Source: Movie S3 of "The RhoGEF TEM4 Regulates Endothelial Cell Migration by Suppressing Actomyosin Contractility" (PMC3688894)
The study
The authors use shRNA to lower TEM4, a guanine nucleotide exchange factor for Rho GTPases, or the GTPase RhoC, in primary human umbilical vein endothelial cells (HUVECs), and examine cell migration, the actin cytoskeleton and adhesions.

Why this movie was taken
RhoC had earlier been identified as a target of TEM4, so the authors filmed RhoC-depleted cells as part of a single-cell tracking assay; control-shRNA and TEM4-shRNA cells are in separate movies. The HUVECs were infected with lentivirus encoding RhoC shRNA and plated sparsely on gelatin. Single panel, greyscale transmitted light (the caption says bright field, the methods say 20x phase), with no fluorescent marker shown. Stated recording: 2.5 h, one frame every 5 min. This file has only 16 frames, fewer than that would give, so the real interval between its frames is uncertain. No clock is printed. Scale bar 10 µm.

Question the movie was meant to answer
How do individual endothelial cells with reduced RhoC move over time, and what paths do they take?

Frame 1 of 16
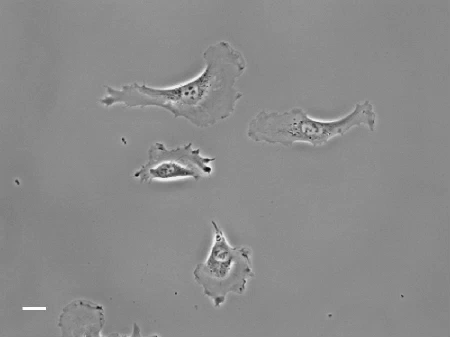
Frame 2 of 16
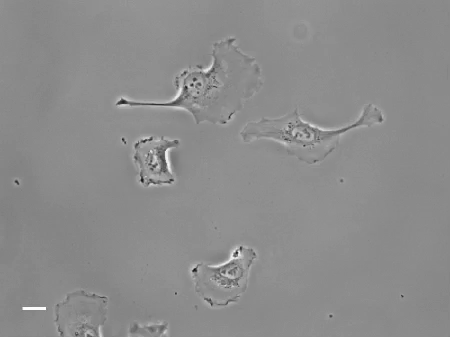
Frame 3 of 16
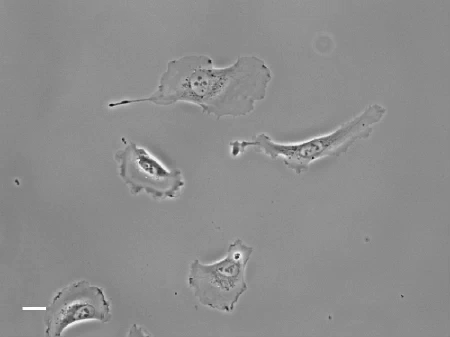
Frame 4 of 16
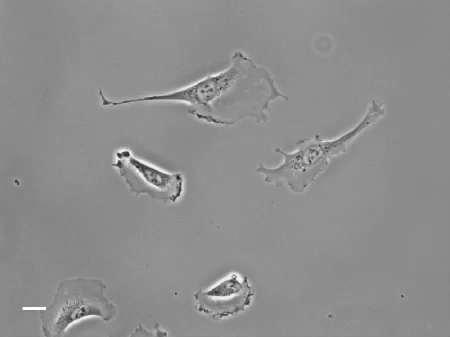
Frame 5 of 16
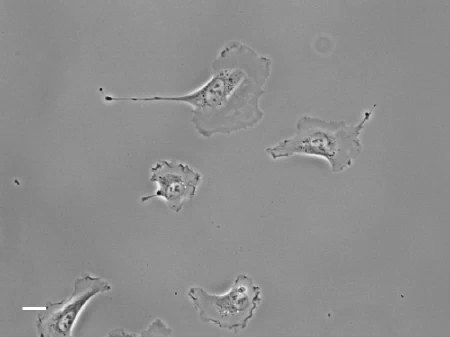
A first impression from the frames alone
The small cell appears to orbit a nearly fixed site, about two turns in the same sense, rather than reversing at random. Seen: read in order, nuclear positions go sideways and down (frames 2-4), across (5), up (6-7), back to the first side (8-9), down (10-12), across and up (13-14), then back and down (15-16). As displayed, that is about two counterclockwise circuits, each roughly 10-15 µm across and taking about 6-7 frames, or 60-70 min if frames are 10 min apart. The smooth contracted rear mostly steps round the outline the same way: bottom (1), right (2), upper right (3-4), lower left (6), bottom (7), lower right (8), right (9), upper side (10), upper left (11). The notes treated the turns as separate reversals. Inference: the front-rear axis may precess continuously, as if a Rac/contractility wave travels round the cortex, with jumps at frames 4-5 and 11-13 where sampling is too coarse. Known: travelling cortical actin waves and rotating lamellipodia occur in other cell types. Positions and angles are by-eye estimates.

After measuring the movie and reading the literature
RhoC-depleted cell swings its rear round one way
In one of four blood-vessel cells followed through this film, all depleted of RhoC, the contracted rear stepped round the outline in one direction, securely for about three quarters of a turn and perhaps for two turns, but the other three cells did not and the cause is untested.

Three limits come first. Only one of the four cells followed through the film behaves this way. There is no counted control distribution, because automatic tracking of the control movie failed. And nothing in this film reports Rac, Rho or myosin, so the proposed wave cannot be tested.

What is seen: the small RhoC-depleted cell travels far and gets nowhere. Its contracted rear, read from enlarged crops, steps round the outline anticlockwise: 12 steps that way, none the other, 2.3 turns in all if every jump took the short way. Two jumps are too large to trust; reversing one leaves 1.3 turns, and reversing both leaves about a third of a turn. The secure part is frames 5-11, three quarters of a turn in six modest steps. The nucleus makes 12 left turns and one right, but that test is marginal (p=0.047) and fails correction for four cells. Its path does not enclose unusual area, so an orbit of a fixed site is not confirmed. Automatic angles do not help: one disagrees, and the other gives sums nearly as large in cells that do not rotate.

The other cells: the lowest turns the same way until about frame 10 and then reverses; the upper and right-hand cells turn about equally both ways. By eye, a control cell also swings about three quarters of a turn and then back. One-sense bouts may therefore be ordinary in these cells.

Partial support comes from one RhoC-depleted cell in the actin film, sampled every minute. Its protrusion runs clockwise round part of the edge, and after a weak hand-over a second protrusion does the same. Its retraction does not circulate cleanly, and the actin control film was not opened. The opposite sense argues against a fixed handedness.

The paper reports frequent turning and protrusions that collapse and re-form. Fig. 4A marks frames of the sweep and at least one plotted RhoC track loops, but I found no measurement of rotation. Rotating edge activity is described in Dictyostelium and predicted by contractile-cell models. RhoC-depleted cells have faster protrusion (Fig. 4B) and more active RhoA (Fig. S4A), which makes a link plausible; it is inference.

The frame interval is unresolved, so a turn could take about 30 minutes or an hour.

Verdict: a one-sense bout in one of four cells is partly confirmed; cause and mechanism are untested. Most likely it is a long bout of ordinary persistent turning.

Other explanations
(1) A distinct rotating state, beyond persistent turning, promoted by RhoC loss (about 15%). For: 12/0 steps in the small cell, two part-sweeps in S7. Against: 3 of 4 S3 cells lack it; control sweep of about 270 deg; no control statistics. (2) Aliased random flips: about 15% as main explanation. For: steps 4->5 and 11->14. Against: frames 5-11 are all <=85 deg. (3) Contact-induced repolarisation, main explanation about 8%; part-cause of frames 12-14 plausible. For: contact with the right-hand cell in frames 12-14. Against: turning in frames 1-11 comes earlier. (4) Drift or splicing artefact, <2%. A truly continuous cortical Rac/contractility wave is a subset of rival 1, about 5%: no probe in S3, and S7 looks like separate sectors.

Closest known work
Nearest opened: PMC3688894, the source: same cells; reports turning and unstable protrusion, not cumulative turning sense. PMC2581918 (opened, keyword passages): Dictyostelium 'rotation' pattern = lateral propagation of pseudopodia, period 2.5-3.5 min; same geometry, different cell, much shorter period. PMC5705165 (opened, keyword passages): contractility model gives steady rotation with radius near cell size; theory on keratocyte-like cells, no RhoC or endothelial data. It cites Raynaud et al. 2016 on oscillating, rotating and migrating cells (not opened). PMC7380942 (abstract only): RhoGTPase waves linking leading and trailing edges. PMC3818223, PMC4857094 (listing only): RhoC biosensors. Left as new: only a measured one-sense bout in 1 of 4 RhoC-depleted endothelial cells, and the unreported clockwise part-sweeps in 1 Lifeact cell.

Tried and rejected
Automatic halo vector: visibly wrong. Automatic soma angle: sums just as large in non-rotating cells (+630, -537 deg), so not discriminating. Hand nucleus-minus-centroid: -233 deg, uninformative. Automatic tracking of S1/S2 failed on touching cells and phase rings; crops were read by eye instead. Checks (no output) and 22 (crash) unused. Fixed-centre orbit rejected (area p=0.19). Common handedness rejected: S7 runs the other way. Periodicity not tested: at most two cycles.

